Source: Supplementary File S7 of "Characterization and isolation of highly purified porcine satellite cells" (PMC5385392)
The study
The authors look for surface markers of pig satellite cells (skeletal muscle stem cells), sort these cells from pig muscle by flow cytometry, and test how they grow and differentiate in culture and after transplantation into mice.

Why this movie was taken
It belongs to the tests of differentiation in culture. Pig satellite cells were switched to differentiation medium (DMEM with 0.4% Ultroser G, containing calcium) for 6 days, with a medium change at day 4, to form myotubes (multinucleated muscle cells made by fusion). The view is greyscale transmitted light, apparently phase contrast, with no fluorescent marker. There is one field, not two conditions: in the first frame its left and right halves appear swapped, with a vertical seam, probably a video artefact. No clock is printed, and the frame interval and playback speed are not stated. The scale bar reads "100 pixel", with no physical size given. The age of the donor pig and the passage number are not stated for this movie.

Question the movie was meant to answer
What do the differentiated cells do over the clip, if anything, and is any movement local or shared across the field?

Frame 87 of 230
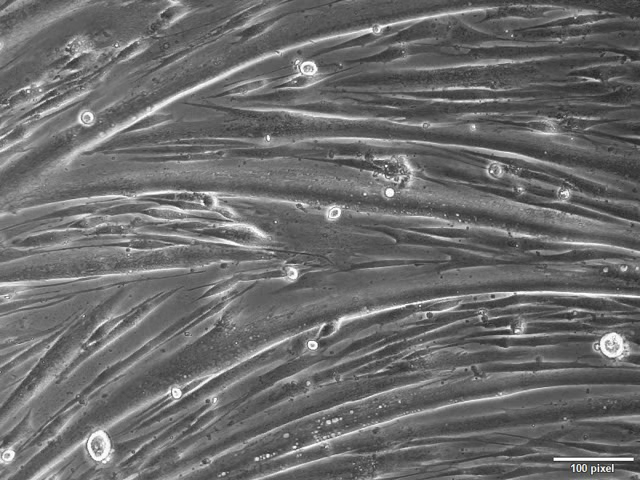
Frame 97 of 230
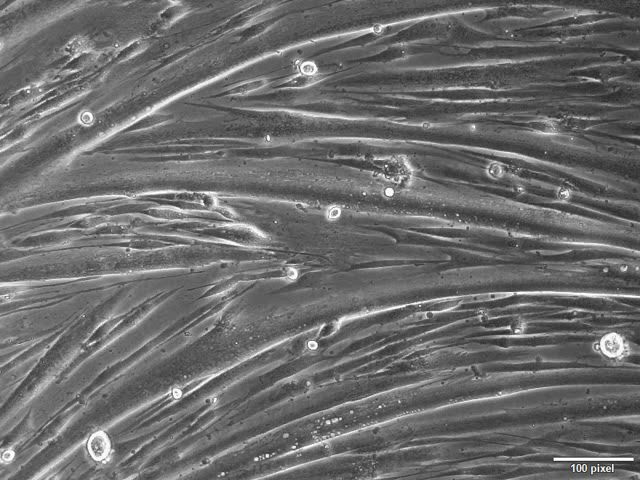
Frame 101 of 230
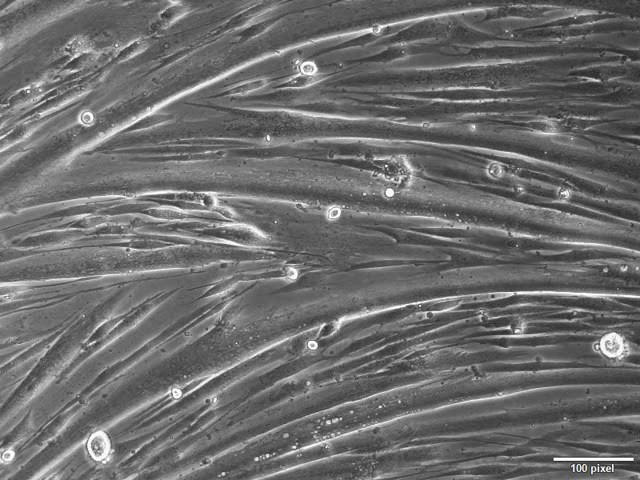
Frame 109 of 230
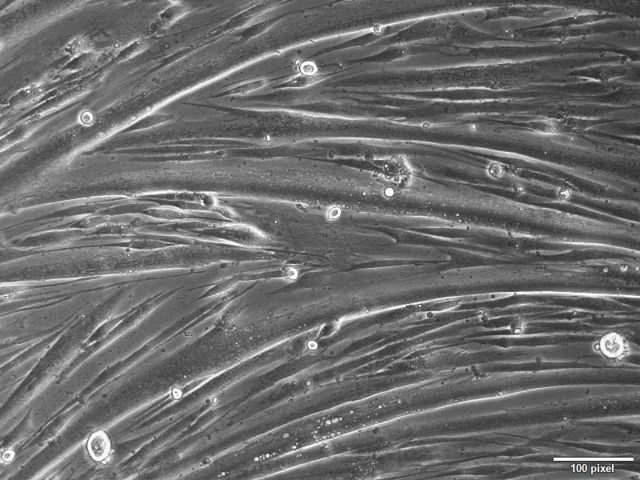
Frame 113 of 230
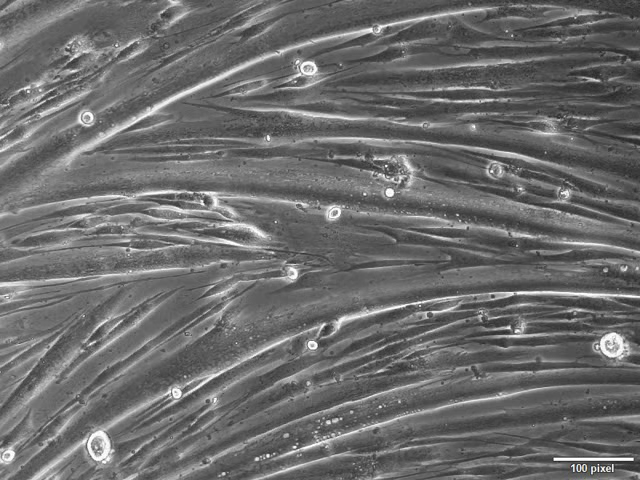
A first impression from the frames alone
Possible transient 2:1 locking between two supposedly independent units. In the noted twitch times, the upper/central pair fires at 87, 100, 112, 131 and 147. The droplet myotube fires at 86, 99, 113, 130 and 146, with exactly one extra twitch between each of these. The matched intervals vary together (13, 12, 19, 16 against 13, 14, 17, 16), and the droplet myotube leads by one frame in four of five cases. The pattern is absent or weak earlier and breaks at 161 against 164. The notes call coincidences chance level over the whole clip, and the total count does not contradict that, but averaging could hide a short locked episode. Intermittent electrical, mechanical or chemical influence is a guess. Choosing the window afterwards makes chance a serious rival.

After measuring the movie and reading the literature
Brief two-to-one muscle twitching, perhaps chance
In one clip of cultured pig muscle fibres, one twitching group gave five beats in a row that each fell close to every second beat of another group, but the match was loose and short, so chance is somewhat likelier than a real link and the clip cannot settle it.

The two tests that would settle a link between these muscle cells, blocking their junctions and recording for longer, cannot be run on this clip. What follows is one pair of units in one movie.

The beats are real. Local displacement in every frame gave 17 twitches in the upper/central group, 29 in the droplet myotube and 11 in the large myotube between them. Regions of one group agree to 0.03-0.11 frame. In frames 86-147, 5 of 5 upper twitches fall within 1.3 frames of every second droplet twitch, as the first reader said; over the whole clip only 8 of 17 are that close. Duplicate frames do not change these lags, and static objects do not twitch. A looser 2:1 count covers 9 upper beats, from frame 33 to 161.

Whether this is locking is not shown. Against it: phase scatter over nine beats is 0.18 cycle, one of five lags changes sign, the run shrinks to 3 beats at a tolerance of 1.0 frame, and the close match of intervals follows from the lag limit itself (median r 0.964 in 365 chance runs). After frame 161 the upper group's mean interval fell from 15.9 to 10.8 frames while the droplet's stayed near 8.2, and the phase slipped. The large myotube between them followed neither.

For it: independent units given the same two rates reach a five-beat run in only 0.7-1.8% of simulations. Surrogates that scramble rate reject independence strongly; those that keep rate or order give corrected p of 0.02-0.08 on the frame clock, and one duplicate-removed run statistic gives 0.002-0.005. Dependence of upper intervals on droplet phase reached p=0.053, the lowest of six such tests. The opposite test was null (p=0.30), but simulation shows it had only 2-4% power, so I no longer count it. A simulated strong pull makes five-beat runs common (38-74%) but reproduces the nine-beat scatter in only 14-16%.

None of these p values covers the first reader's freedom to choose the pattern and window. I therefore put chance alignment at about 60%, weak coupling 25%, a shared change of rate 12% and video timing 3% (inference). Cause is untested.

The paper says only that the myotubes contract; no figure opened shows timing. The nearest work, PMC5095645, reports electrical coupling between rat myotubes. Only a short, loose 2:1 relation in one pair of pig units would be new, and this clip does not establish it.

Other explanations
A. Weak or intermittent coupling, electrical or mechanical: about 25%. For: the low simulation and surrogate probabilities above; a simulated pull of U toward D of 0.6-0.8 gives runs of 5 or more in 38-74% of trials; D-to-U phase dependence p=0.053; coupling is described in rat myotube cultures (PMC5095645). Against: loose phase, sign change in 1 of 5 lags, U-to-D phase dependence p=0.30 (n=15), direct pull correlation 0.31, p=0.14 (n=15); L, lying between, is locked to neither (longest 2:1 run 2 beats); no visible kick in U at 12 isolated D twitches. The U-to-D phase test has only 2-4% power in the pull simulation, so its null result says almost nothing. The same simulation with strong pull gives 9-beat scatter as low as observed in only 14-16%, so this model is not a good fit either.
B. Shared slow change of rate (temperature, medium, light): about 12%. For: some long intervals coincide near 56-86; interval-rate r=0.24; matched-interval r=0.66 outside the window, though nearest-matching inflates this. Against: p=0.18 and 0.09; rates part after 161.
C. Video timing artefact: about 3%. Against: U twitch widths stay 4.0-4.6 frames through 182; static references do not twitch. Left open: U widths shorten to 2.8-3.9 at 194-215, where a changed time base is not excluded.

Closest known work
Nearest: PMC5095645 (opened at passages). Cultured rat myotubes show concomitant bursts, attributed to electrical coupling by incomplete fusion; it also cites work finding myotubes electrically independent. Same: interaction between spontaneously active myotubes. Differs: rat, electrodes, near-synchronous bursts; no 2:1 episode in the passages read.
PMC6190753 (opened at passages): primary myotubes spike somewhat randomly at 19 days and are synchronised across the culture by 31 days or earlier. Differs: electrical, older cultures, no n:m ratio.
PMC4574010 (opened at passages): pig satellite-cell myotubes in Ultroser G contract regularly and spontaneously, with movies at 4-60 days; no timing relations in the passages read.
PMC7411013 (opened at passages): C2C12 contractions look more concerted on softer gels; the authors cannot rule out chance.
PMC8178324 (title and opening only): heart-cell clusters synchronise beating.
Left as new, if real: only a short, loose 2:1 relation between one pair of pig myotube units.

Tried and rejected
Five-beat phase coherence 0.78, p 0.10-0.59 by null; whole-clip coherence 0.16, p 0.57-0.91; coincidences 8 of 17, p 0.12-0.26. L against U or D: longest 2:1 run 2 beats; phase tests involving L p 0.18-0.79. Six phase-dependence tests in all, lowest p 0.053 (D to U), uncorrected. In my first draft I used the U-to-D phase test as evidence against coupling; the power simulation shows it cannot bear that. Event-difference maps (U n=3) had contaminated averages and are not used as evidence.

